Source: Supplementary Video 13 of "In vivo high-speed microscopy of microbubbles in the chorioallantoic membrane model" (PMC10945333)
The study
The authors inject Definity microbubbles (lipid-shelled, gas-filled) into a vein of the chorioallantoic membrane (CAM) of living duck embryos grown outside the shell, at days 11-13 of incubation. They drive the bubbles with a single 5 ms focused ultrasound pulse (about 1 MHz, 0.5-3.5 MPa) and film the vessels and the blood inside them.

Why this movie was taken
High-speed cameras cover only fractions of a second, so a second, slower camera (60 frames per second) filmed the same field for longer, to look for effects on the scale of minutes. This is a single-vessel-scale view (40x objective) of a branching CAM vessel in brightfield. There is no fluorescent marker; the red blood cells are seen directly by transmitted light. The pressure used, vessel diameter, scale bar and exact moment of the pulse in this clip are not given. No clock is printed.

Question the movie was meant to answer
Over a minute timescale around sonication, what happens to the vessels and to the blood in each branch?

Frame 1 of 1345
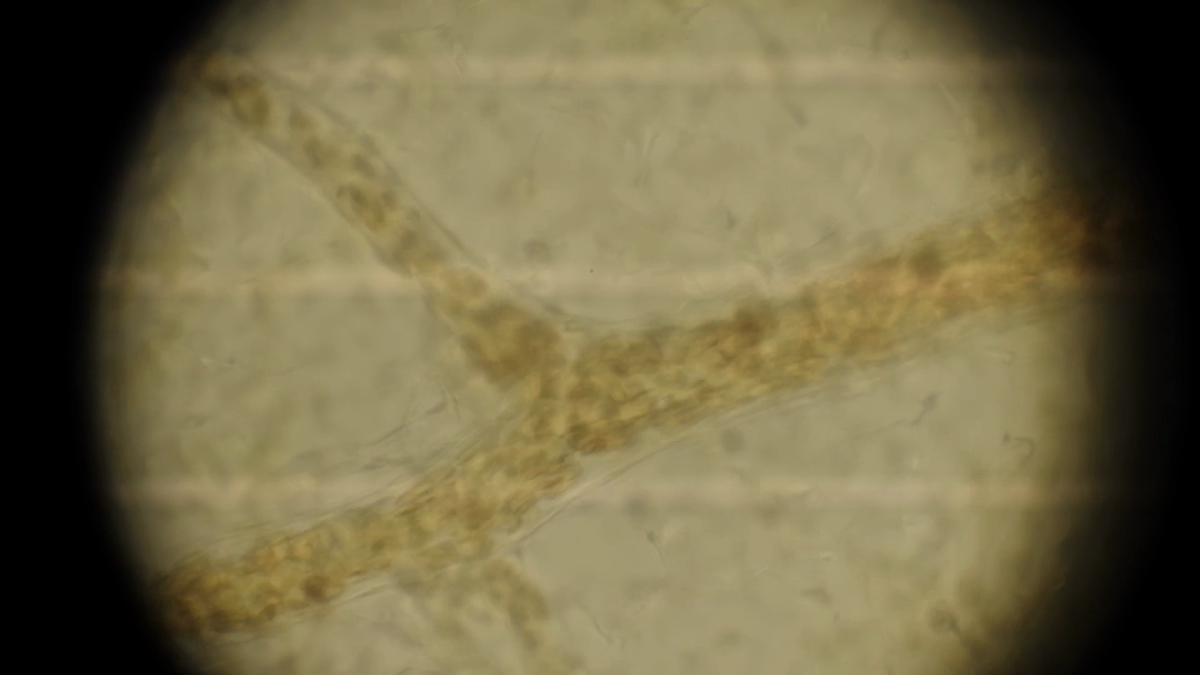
This is a branching vessel of the chorioallantoic membrane, the duck embryo's respiratory organ, where blood pumped by the embryonic heart runs through thin-walled vessels to and from a dense capillary layer for gas exchange. Haemoglobin in the nucleated red cells absorbs the transmitted light, so the blood itself supplies the contrast. Endothelium, with probably only sparse mural cells and loose matrix around it, separates that blood from the stroma. Injected microbubbles travel with the red cells; an ultrasound pulse makes them expand and collapse, pushing and pulling on the wall. The experiment asks whether those milliseconds of stress leave longer effects, such as leakage, constriction, clotting or rerouted flow.

At this moment the vessels look intact and perfused. Red cells fill the main vessel almost wall to wall, while the narrower upper branch carries a looser column with plasma gaps, then a denser group where it meets the junction. A fainter branch leaves the lower side, partly out of focus. Fine lines flank the main vessel, probably its wall and surrounding fibres, and no pool of red cells lies in the tissue outside. One still cannot show flow speed or direction, and no bubble can be identified, so whether the pulse has already fired is unknown.

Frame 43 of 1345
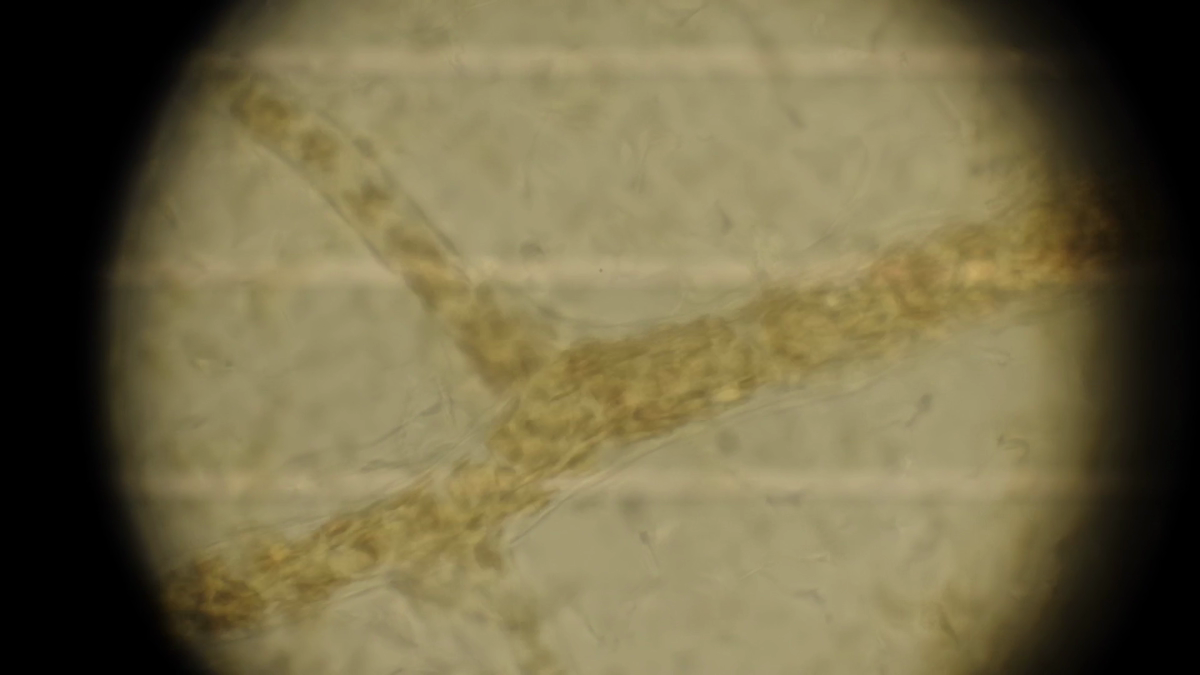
Blood keeps flowing through all the visible branches during this short interval, about 0.7 s if the clip runs at the camera's 60 frames per second. In the main vessel, the red-cell pattern is replaced so completely between samples that single cells cannot be followed, so direction remains unresolved. The upper branch still carries separated groups of cells with plasma between them, and the groups change position and spacing. Most of its dense patch at the junction turns over as well, so cells are passing through the branch mouth. One dark spot about a cell or two across, in the angle between the upper branch and the limb beside the lower branch, hardly changes; it could be cells held there, or cells lying outside the stream.

Thin flickering tracks in the stroma show that capillaries around the junction carry cells too. The upper branch's walls draw in by only about 4% of its width, too little to call constriction yet, and no red cells pool in the open stroma. Nothing here marks an ultrasound response.

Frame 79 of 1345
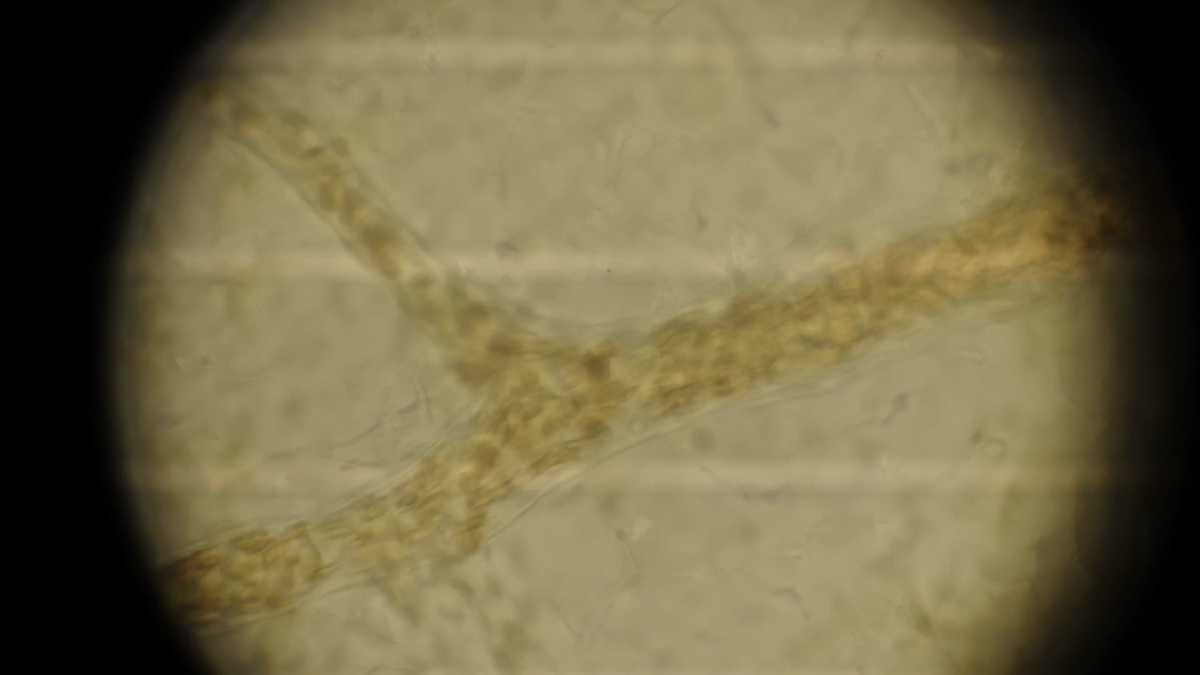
The circulation continues without visible interruption, and the embryo is still supplying all three branches. The upper branch shows this best: its red-cell column thins to sparse groups with plasma between them, then becomes more closely packed again within about 0.6 s (assuming 60 frames per second). Such swings are probably uneven delivery of cells from the branching network, perhaps with a heartbeat component. Vessel calibre cannot explain them, because the branch's walls move only slightly and in one direction, drawing in by another 4% or so while the packing goes down and up.

Where the upper branch meets the main vessel, cells keep rearranging, and a pale oblique gap now separates the junction's cells from the column beyond it. This is probably plasma between two differently packed streams; it is too brief to suggest an obstruction. The small dark spot in the angle of the junction stays put while these cells pass. The whole membrane also drifts, separately from the slow wall movement. No red cells pool in the open stroma, flow direction remains unresolved, and no ultrasound effect is evident.

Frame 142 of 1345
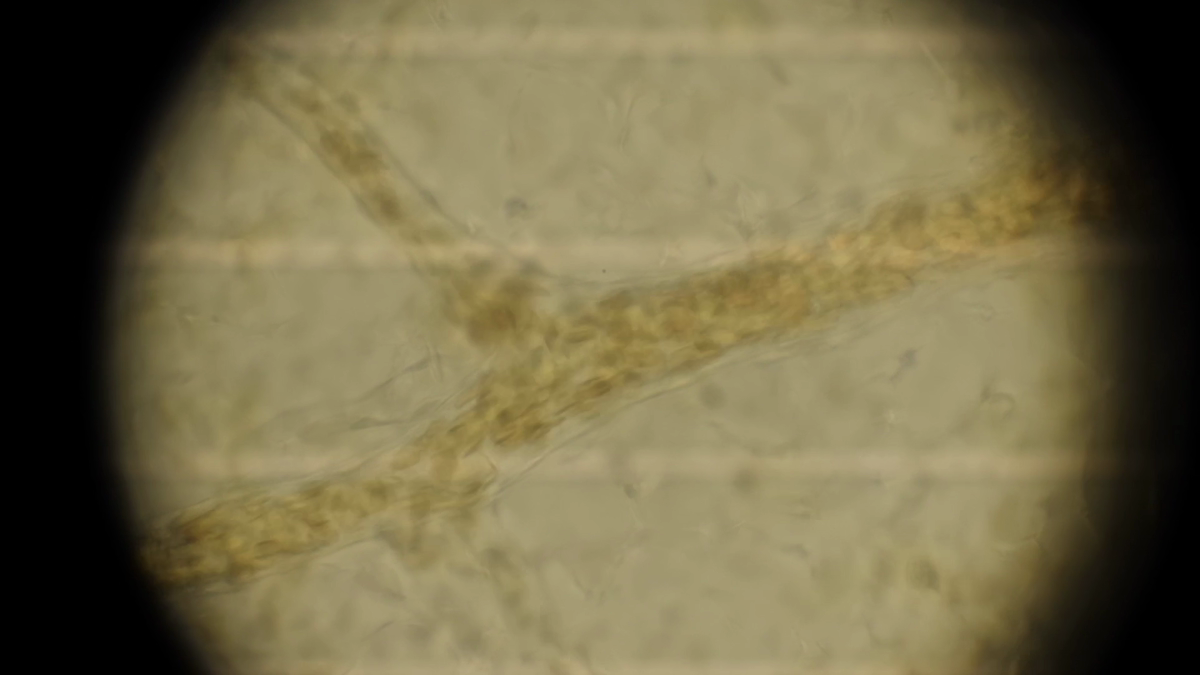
Blood still perfuses all the branches over this second or so (at 60 frames per second), but the vessels are beginning to draw in. The upper branch loses about 6% of its width and the lumen beside the lower branch about 7%. The stroma on the two sides of the main vessel also moves closer together, so this is a real approach of the walls rather than focus or drift. Contraction of the vessel wall, or lower pressure inside it, could do this.

Red cells repeatedly crowd at the mouth of the upper branch, and in the current frame that dense group is partly set off from the main stream by paler plasma. Its outer part is replaced between samples while a dark core in the angle of the junction stays in place. Cells are therefore probably passing beside a few that are held, or that lie outside the stream. The upper branch still exchanges its cell groups, so it is not blocked.

The column beside the lower branch loosens and refills much faster than the walls move, which is a change in cell packing. Separate cell groups change in the lower branch, so it is perfused. No red cells pool in the open stroma, and neither flow direction nor the cause of the narrowing can be established.

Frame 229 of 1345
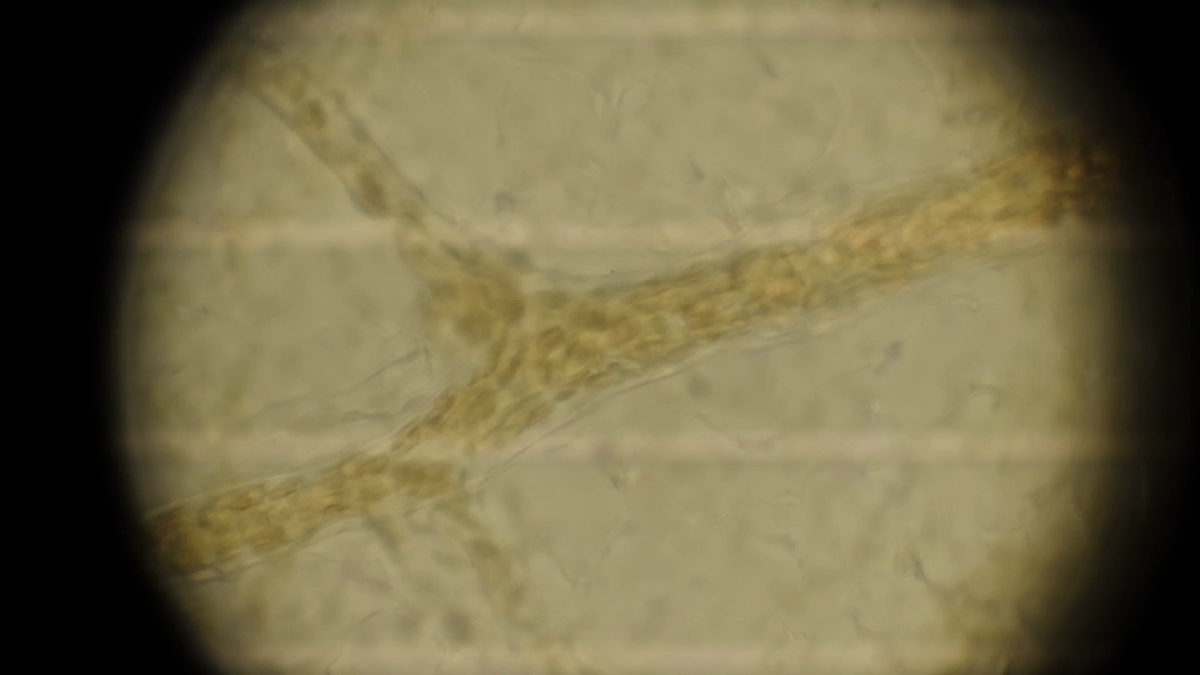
The embryo keeps all the branches perfused over this roughly 1.5 s (at 60 frames per second), while the vessels go on narrowing. The upper branch loses another 8% of its width, making it about a fifth narrower than at the start, and both limbs of the main vessel lose about 5%. A loss shared by every branch suggests a wall contraction spreading through the network or a fall in pressure, not a local squeeze.

The junction's dense group has two parts. Its outer cells loosen, compact and spread toward the main stream as they pass. Its core, in the angle between the upper branch and the lower-branch limb, scarcely changes while the blood beside it is replaced, and it is darker and larger than before. Cells are probably being held there, either within the branch mouth or just outside it. The upper branch still carries a few separate clumps with plasma between them.

At the lower branch, the main column briefly thins and then refills, with a packed group now lying along that side behind a pale, plasma-like seam. Whether cells enter or leave the branch is unresolved. No red cells pool in the open stroma, and no ultrasound pulse can be identified.

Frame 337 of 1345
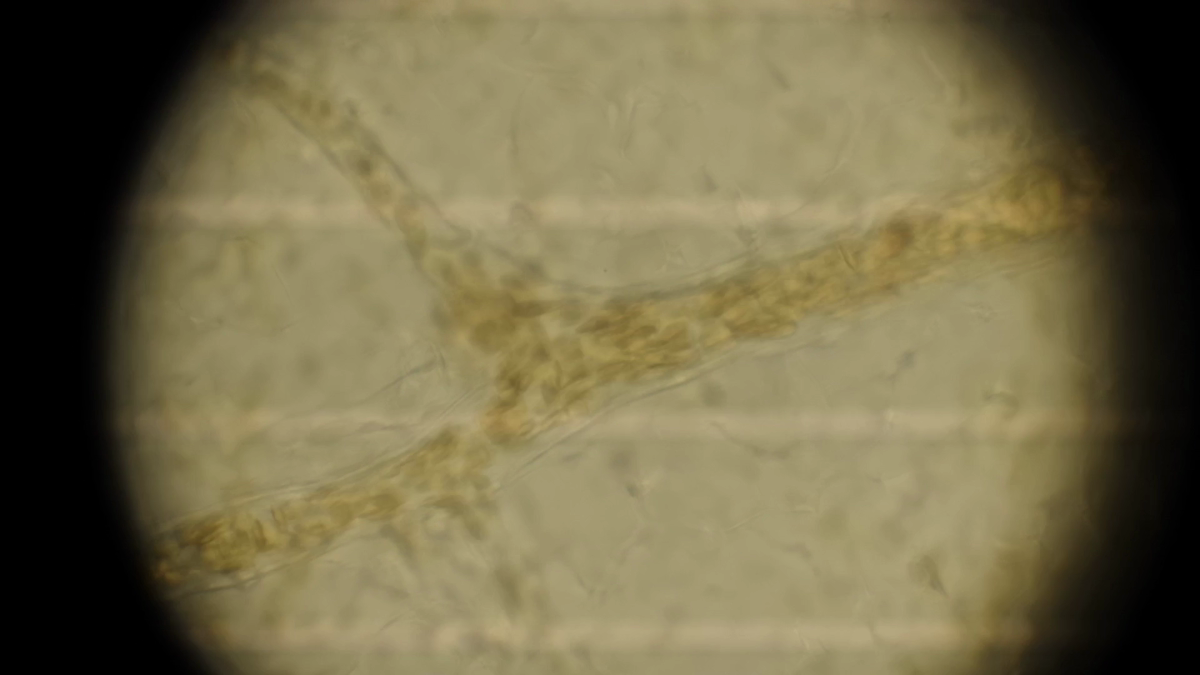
The vessels keep narrowing, and the blood in them is becoming thinner in red cells. Over about 1.8 s (at 60 frames per second) the upper branch loses another 9% of its width and is now more than a quarter narrower than at the start; the lumen beside the lower branch is about a fifth narrower. In that limb the column goes from nearly wall-filling to broken groups with plasma between and beside them, and a pale gap partly separates it from the packed cells at the junction. The upper branch also carries fewer cells. Reduced inflow from a narrowed vessel upstream could cause both changes, with unequal sharing of cells and plasma at the junction, as known from other microvascular networks, adding to the local dilution.

Flicker from moving cells has weakened in the capillaries near the junction, which suggests that they too receive fewer cells. The junction's dark core stays still while cells pass beside it, and has grown again. Cell groups in the upper and lower branches continue to turn over. No red cells pool in the open stroma, and neither flow direction nor an ultrasound pulse can be identified.

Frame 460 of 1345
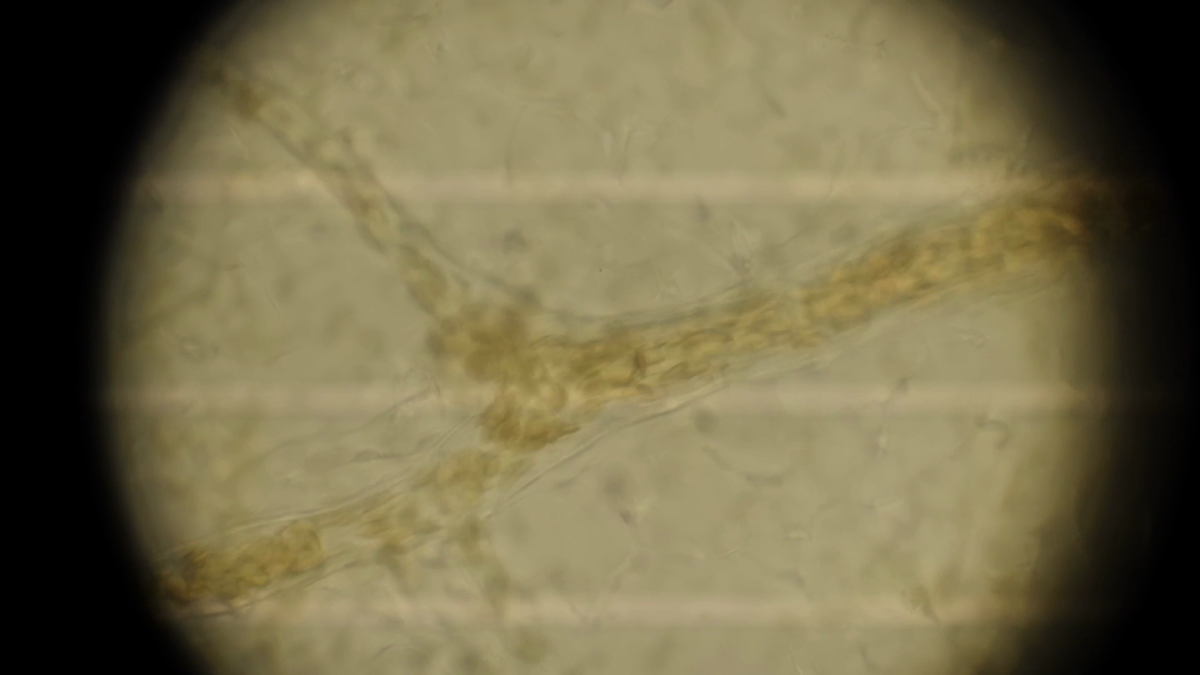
Blood still perfuses the network, but every branch narrows a little more over this 2 s (at 60 frames per second). The lumen beside the lower branch loses about 9% and the upper branch about 6%, and red cells stay sparse. In the limb beside the lower branch, cells spread out, regroup into clumps and partly refill; now a plasma-rich stretch separates a packed group farther along from looser cells near the junction. This turnover shows that the limb is not plugged, and the repeated thinning makes a single passing gap unlikely. The opposite limb stays more densely packed, so cells and plasma are probably being shared unevenly, on top of a lower supply to the whole field.

The junction's crowd now has a clear stationary core. Cells at its edge that face the main stream are replaced continually, but the dark part in the angle of the junction holds its place and shape. It is probably a retained group of red cells, in the branch mouth or leaked beside it; a single focal plane cannot tell which. The upper branch keeps exchanging cells past it. No red cells pool in the open stroma, and flow direction is unresolved.

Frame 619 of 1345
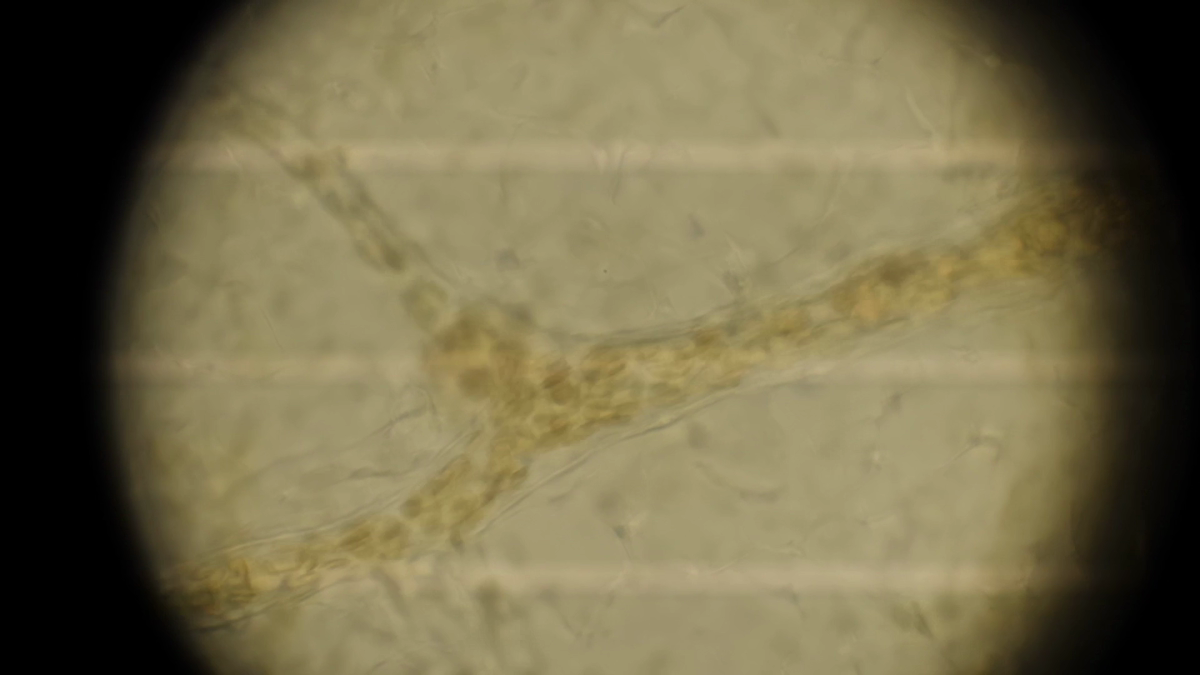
The embryo keeps blood moving through a network that is still slowly narrowing, while the limb beside the lower branch regains a more continuous, though loose, stream of red cells. Over about 2.7 s (at 60 frames per second), its cells join into a strand, separate into clumps around plasma gaps, and join again; the current strand reaches the junction but leaves plasma along the walls. The walls themselves have come about 7% closer in this limb and 5% in the upper and opposite branches. Repeated refilling favours fluctuating cell delivery within a smaller lumen over loss of perfusion.

The opposite limb also shows looser stretches and a plasma margin, so the dilution is not confined to one limb, and a general fall in cell supply probably contributes. Individual rounded cells stand out there, perhaps because flow has slowed, although cell orientation or focus could explain it. Capillaries nearest the junction show little moving blood now.

The stationary mass at the junction has become larger and darker over the interval; cells stream along one side of it, and the upper branch still exchanges small groups. The lower branch still flickers with passing cells. No red cells pool in the open stroma, and direction remains unresolved.

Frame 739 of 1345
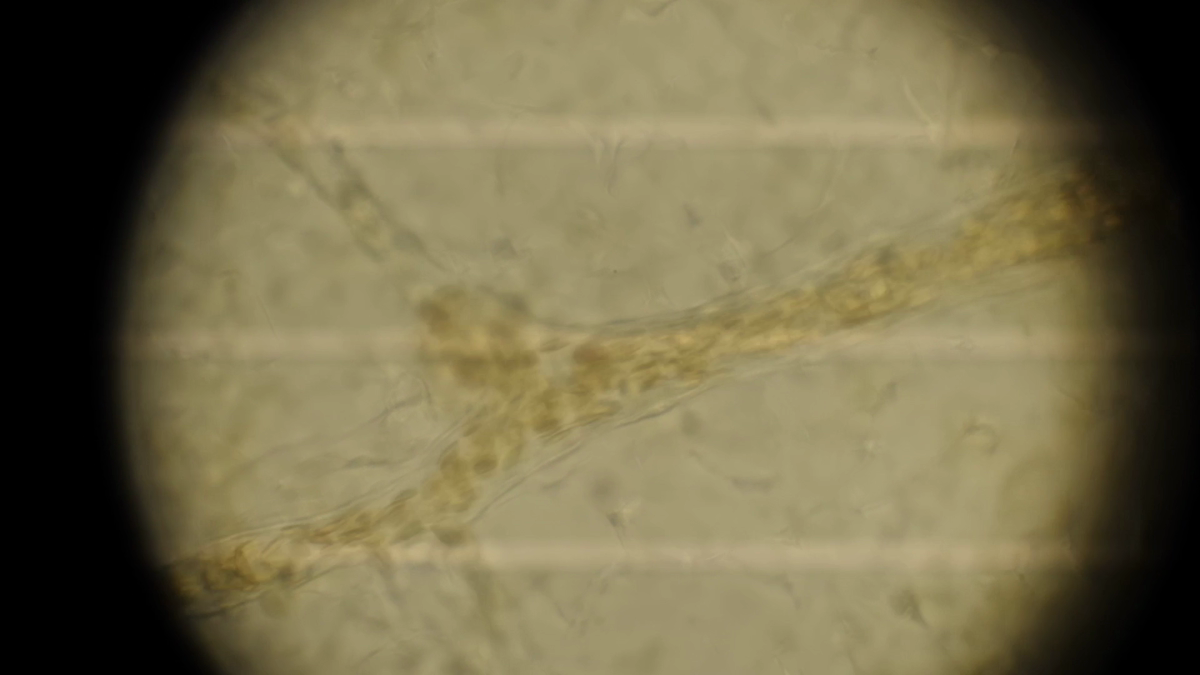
The embryo keeps the network perfused, but the upper branch now carries red cells only in bursts. Over about 2 s (at 60 frames per second), its stretch next to the junction nearly empties, regains small groups, and is now mostly plasma again. Its narrowing has levelled off at about two thirds of its starting width, so these gaps are not caused by further closing; fewer cells are getting into or along it. The stationary mass at the junction persists through the gaps, as expected if its cells are held there rather than continually resupplied. Cells still pass along its side, and a pale plasma pocket now separates part of the crowd from the main stream.

The limb beside the lower branch again thins and rejoins into a loose strand, inside a lumen that has lost another 5% or so. Farther along, slender profiles appear among its packed cells, probably flattened oval red cells seen edge-on; their sharpness may mean slow flow there. The opposite limb keeps a continuous column with plasma margins. Capillaries next to the junction have lost almost all their flicker, although a loop farther off stays perfused, so microvascular supply is failing locally. No red cells pool in the open stroma, and no ultrasound pulse is visible.

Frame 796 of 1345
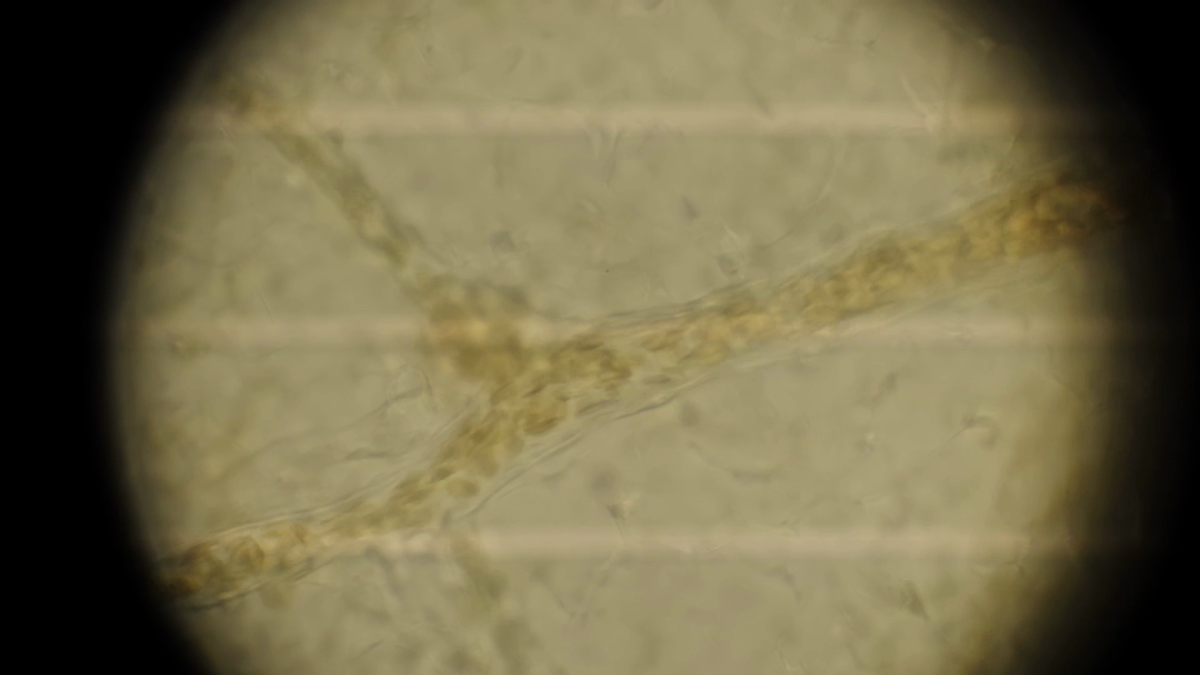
The upper branch regains its red-cell supply: within about 0.3 s (at 60 frames per second) cells bridge the plasma-rich stretch next to the junction, and a nearly continuous column persists for the rest of this roughly 1 s interval. Its walls hold about the same narrowed width before and after, so the earlier emptying was intermittent cell delivery rather than closure. Cells change too much between samples to show which way they travel.

The junction's crowd now merges in outline with that column and with the main stream, and its plasma pocket has gone. Moving cells fill the space around the mass, but its core does not move or change shape, so the merging reflects refilling of the passage beside it rather than release of the held cells.

A plasma gap briefly breaks the opposite limb's column and then refills. In the limb beside the lower branch, separate oval cells turn over within plasma, while the lower branch itself shows changing cell groups, so it still carries blood. All the vessels remain clearly narrower than at the start. No red cells pool in the open stroma, and no ultrasound pulse is visible.

